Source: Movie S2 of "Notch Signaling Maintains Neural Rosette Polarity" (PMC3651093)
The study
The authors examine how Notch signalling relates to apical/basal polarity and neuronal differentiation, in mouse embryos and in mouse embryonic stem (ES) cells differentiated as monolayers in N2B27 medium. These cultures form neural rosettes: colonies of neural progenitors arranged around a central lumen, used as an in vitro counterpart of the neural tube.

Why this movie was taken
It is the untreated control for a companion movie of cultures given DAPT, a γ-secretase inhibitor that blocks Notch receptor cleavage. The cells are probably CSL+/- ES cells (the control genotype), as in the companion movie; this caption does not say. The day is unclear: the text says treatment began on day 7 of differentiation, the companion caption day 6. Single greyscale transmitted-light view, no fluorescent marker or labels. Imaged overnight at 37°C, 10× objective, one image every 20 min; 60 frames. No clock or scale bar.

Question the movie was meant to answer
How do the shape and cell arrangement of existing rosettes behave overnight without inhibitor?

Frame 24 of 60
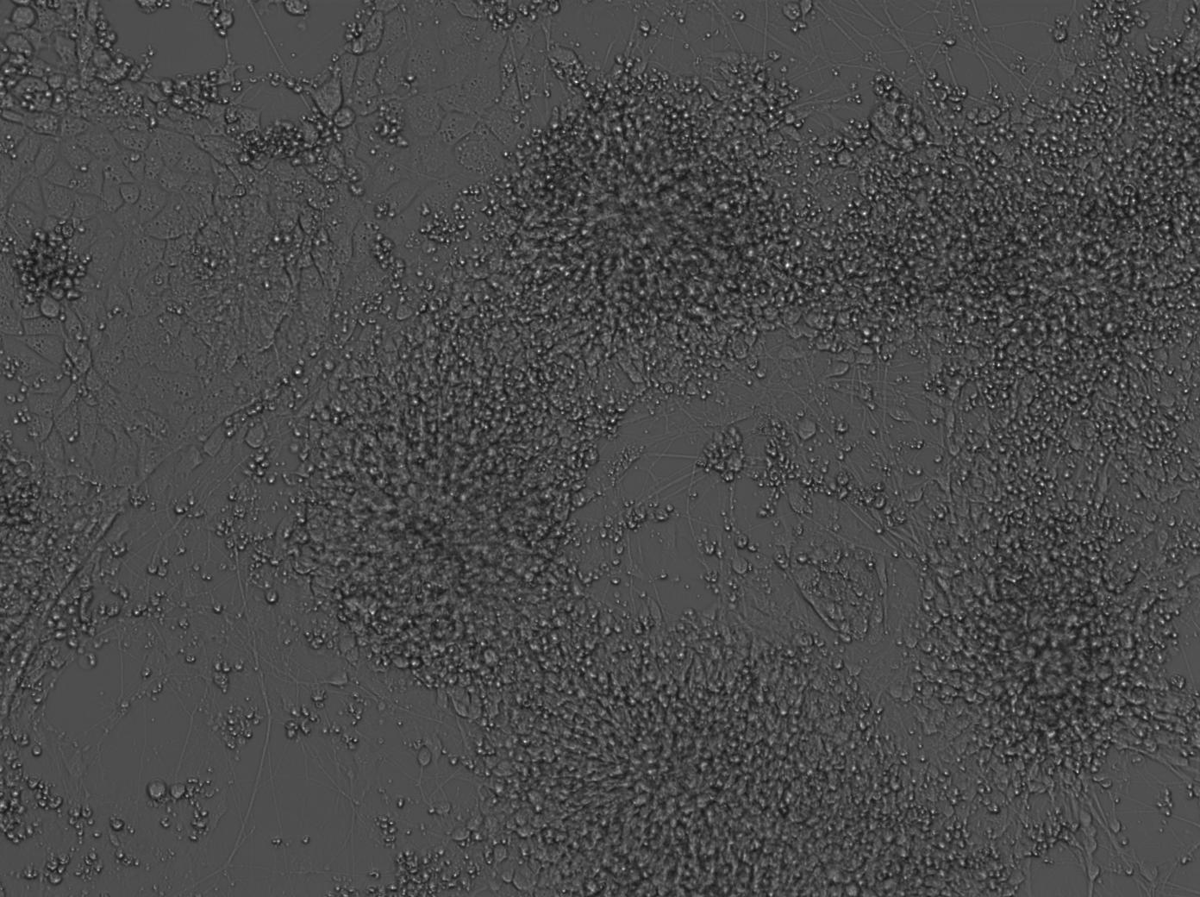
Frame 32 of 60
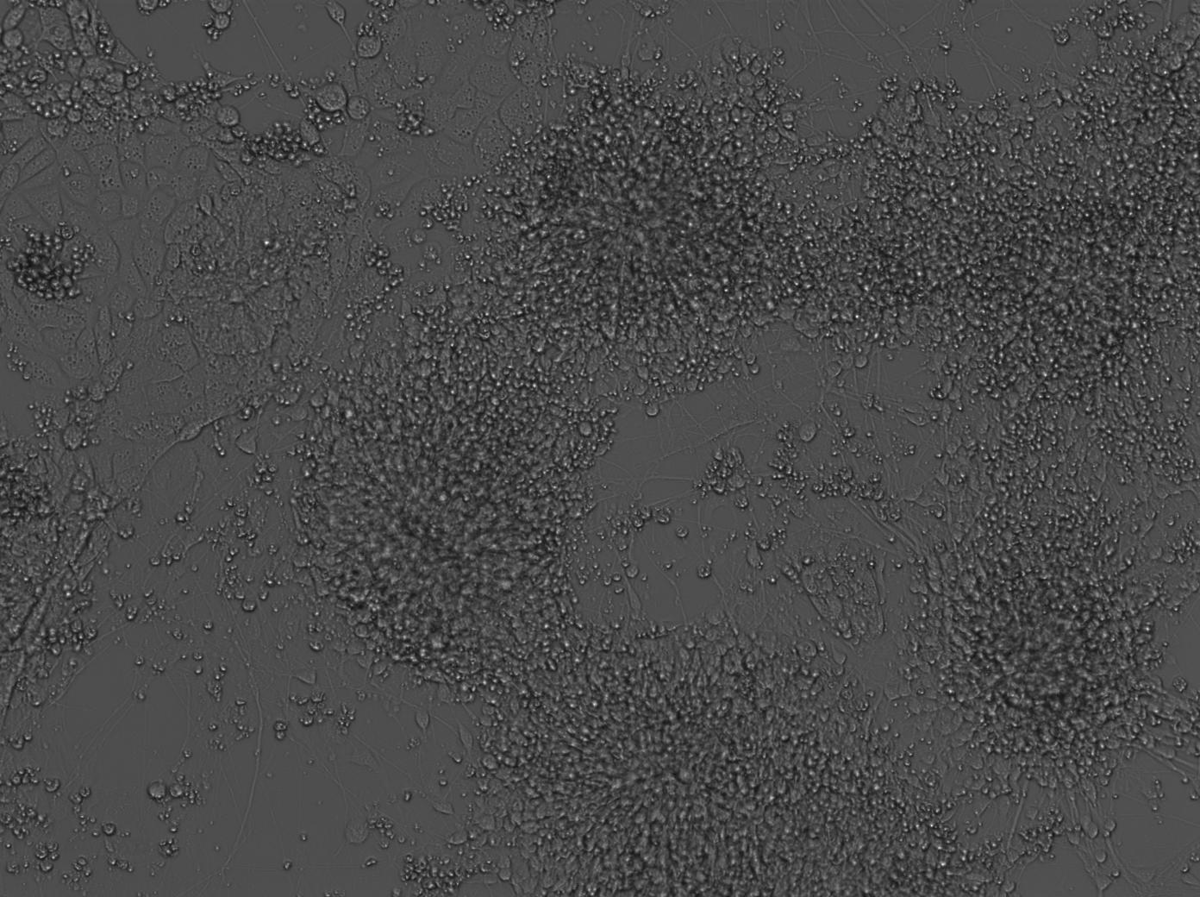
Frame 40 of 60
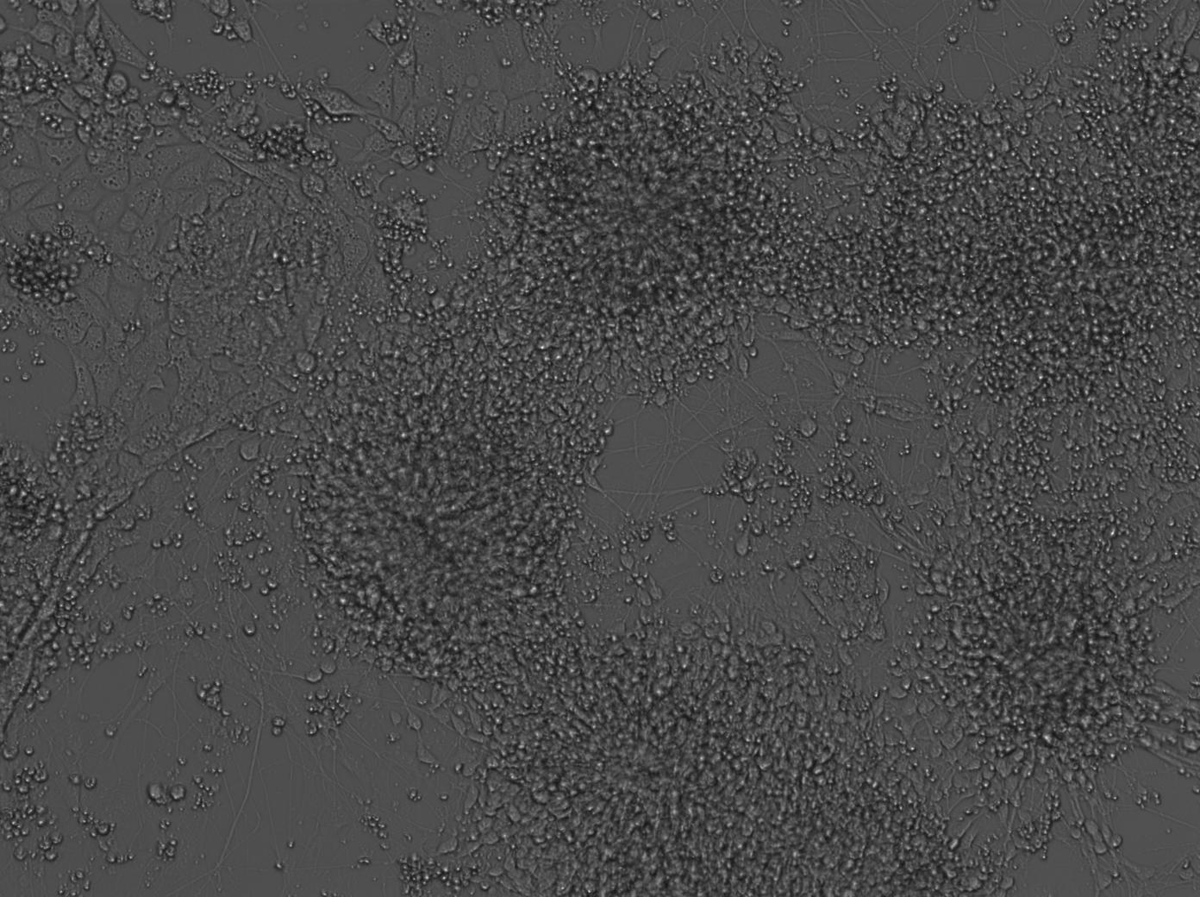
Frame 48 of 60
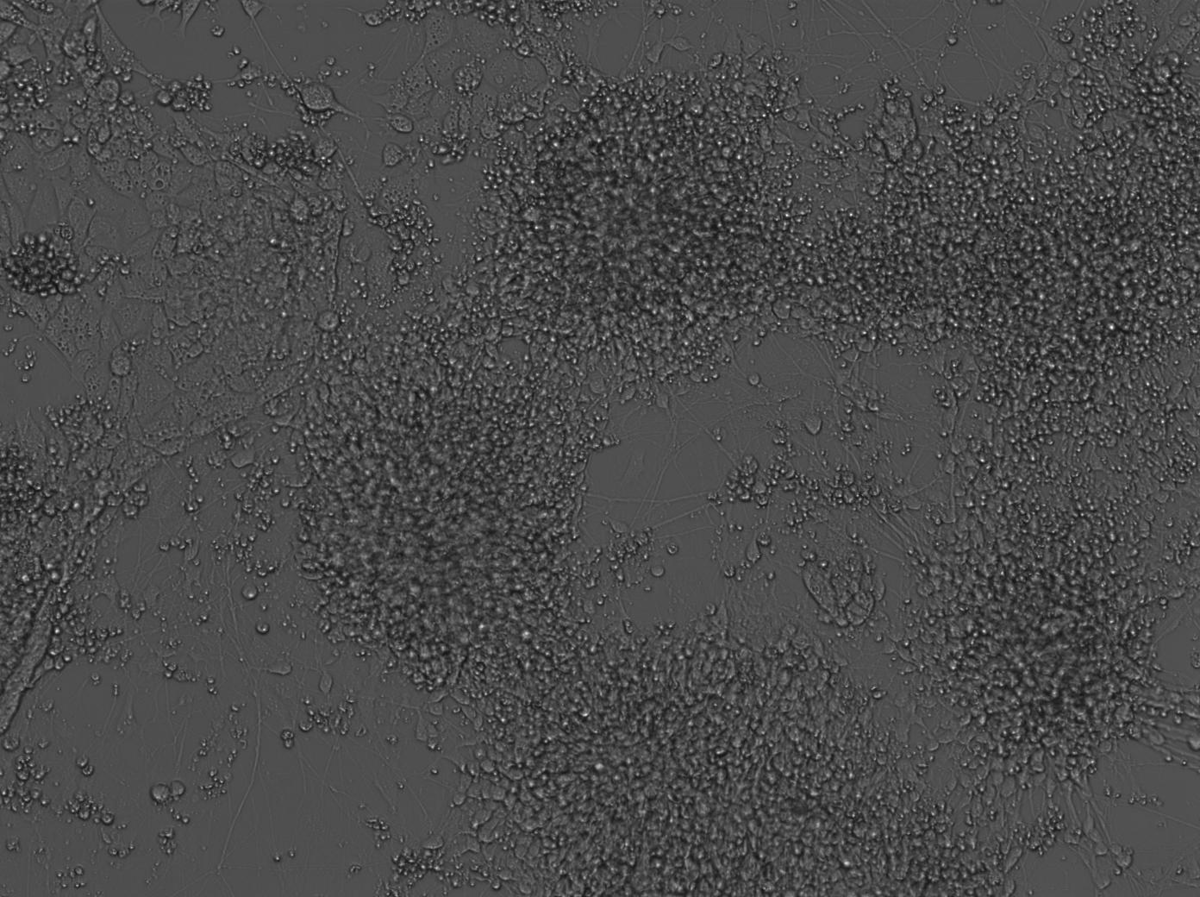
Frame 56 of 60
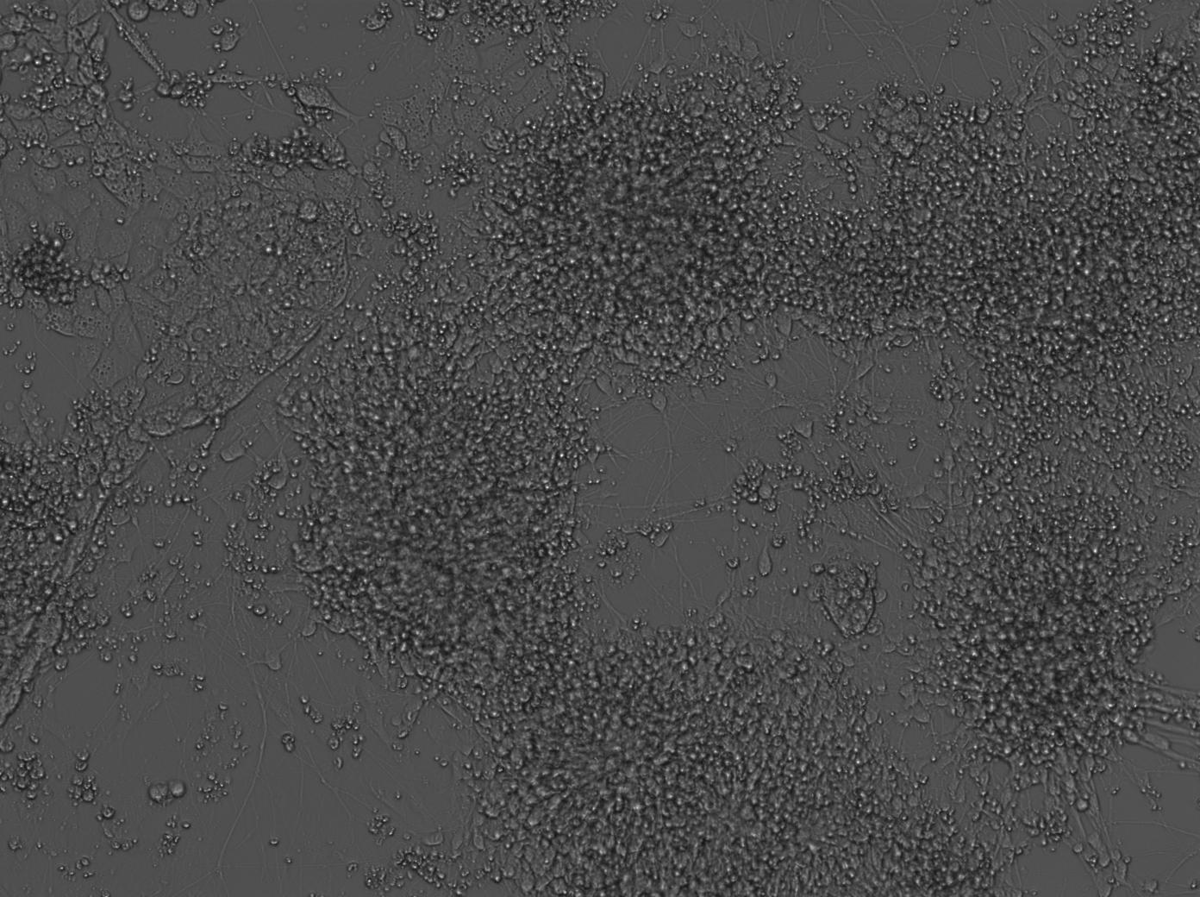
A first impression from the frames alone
Untreated rosettes lose their visible spokes at different times while staying cohesive. Seen: elongated cells point to a common centre in the first hours (for example frames 7-17). From about frame 24 the left colony turns granular, and the upper and lower colonies follow later. Cell outlines stay sharp and the colonies neither shrink much nor disperse. Known: progenitors lose radial shape when they differentiate, and newborn neurons accumulate outside or over the epithelium. Inference: each rosette may have its own age or differentiation clock, with neurons building a second layer over a still-polarised core, or progenitors rounding up without losing adhesion. Either way, loss of spokes in transmitted light is not specific to Notch inhibition, which matters for reading the DAPT companion.

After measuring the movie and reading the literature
Spokes fade in three untreated neural rosettes
In one untreated overnight culture the spoke-like cell pattern of 3 of 3 clear neural rosettes weakened by about a third to a half, without the colonies opening or dispersing; what causes the fading cannot be told from this movie.

The cause of this fading cannot be settled here. Telling a hidden rosette core from a lost one needs a focal series or a lumen marker, and the movie has neither.

What is seen is narrower than the first report. Rosette progenitors are elongated and point at a common centre. Measured as local orientation towards that centre, radial order falls by 58%, 35% and 42% from its peak in 3 of 3 clear rosettes. In the outer annulus only one of three falls clearly. The change is gradual, not an event at frame 24: the left rosette reaches half-fall near frame 28 (9 h) and the lower near 41-42 (13.5 h), but their intervals overlap in the inner annulus and the upper is unresolved. Spokes are not fully lost. Two rosettes end above the mirrored null, and the left shows spokes again at frame 59. No colony disperses, and all three centres keep their texture. Illumination, drift and repeated frames are excluded; simple blur does not reproduce the fall, though real focal change remains possible.

The first reader proposed a layer of neurons over a polarised core. Round bright spots do increase, by about 16, 10 and 38 per interior. But adding synthetic spots at those doses gave too small a fall for the left rosette, an erratic result for the upper, and a partial one for the lower. Simple overlay is therefore not enough. Crowding and rearrangement, true partial loss of polarity, and thickening through the focal plane all remain. Separate clocks per rosette are untested.

The source paper bears on this. It already says controls show 'occasional breakdown'. Its fixed control wells keep nearly as many lumen-positive rosettes on day 8 as on day 7 (Fig. 5E), and day-8 controls show radial progenitors around lumens (Figs 6, 7). Those are other wells, but they make general overnight loss of lumens unlikely and suggest that spokes in transmitted light are a poorer readout than lumens.

The single measurable DAPT rosette also loses spokes, mainly in frames 37-48 (12-16 h), no earlier than the untreated left rosette. It then clears its centre: texture within 20 px falls from 0.285 to 0.184 while the centre brightens slightly; the three control centres do not lose texture. One treated rosette, cut by the frame edge, makes this only suggestive.

Ageing human rosettes are known to lose radial organisation. What is left is a time course for three untreated mouse rosettes and a caution: score central clearing or lumen markers, not spokes alone.

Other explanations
1. True partial loss of apico-basal order, the authors' 'occasional breakdown' in controls (about 30%). For: left (1 of 3) ends near null; overlay at the observed dose is insufficient. Against: residual order in 2 of 3; spokes at frame 59; no central clearing in 3 of 3; lumen counts per well hold in Fig. 5E (other wells).

2. Focal-plane change as colonies thicken (about 20%). For: left interior fine/medium texture ratio fell from 0.94 to about 0.8; single-frame return of spokes at frame 59. Against: most of that ratio drop came by frame 13, before the radial fall; sparse objects stay sharp; simple blur does not reproduce it. The refuting through-focus test cannot be run.

3. Overnight imaging stress (under 10%). Whole-field density rises and neurites extend; one field only, so a shared slow stress is not excluded.

4. Separate clock per rosette: untested. Three neighbours, gradual falls, and intervals that overlap in the inner annulus cannot establish it.

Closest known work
Nearest: PMC4608579 (opened in passages), live human rosettes: later rosettes have lower radial organisation, more neurons, greater temporal instability and progressive loss of integrity. Same: radial organisation declines with age. Differs: measures motion, compares stages (day 14 against 35), and reports no trend within its 4 h movies. Left as new: a within-night decline of cell orientation in 3 untreated mouse rosettes of one field.

PMC3651093 (source, opened): 'occasional breakdown' in controls, no time course or form.

PMC2709448 (opened in passages), mouse monolayer rosettes: bright-field time-lapse of nuclear migration, neurons outside or at the periphery, rosettes replaced by neuronal clusters after 48 h of Notch inhibition. In the passages read, no fading of untreated rosettes.

PMC7593581 (abstract only): human rosette formation is not synchronised; concerns formation.

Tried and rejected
Overlay by extra round cells as a sufficient cause: not supported at the observed dose for left, inconclusive for upper, partial for lower; my earlier high-dose version is withdrawn as support. Sharp onset at frame 24: rejected. Complete spoke loss: rejected. Right-hand colony as a non-fading rosette control: unusable, edge-driven. Mean local coherence: weak readout, left 0.230 to 0.206. Migrating centre: none replaces the left one in the whole-frame search. Illumination drift, stage drift, repeated frames: rejected. Simple blur: insufficient. Movie S1 has 60 unique images, each repeated in the file; one frame per unique image was measured. A check returned nothing and was rerun in lighter form as a check.

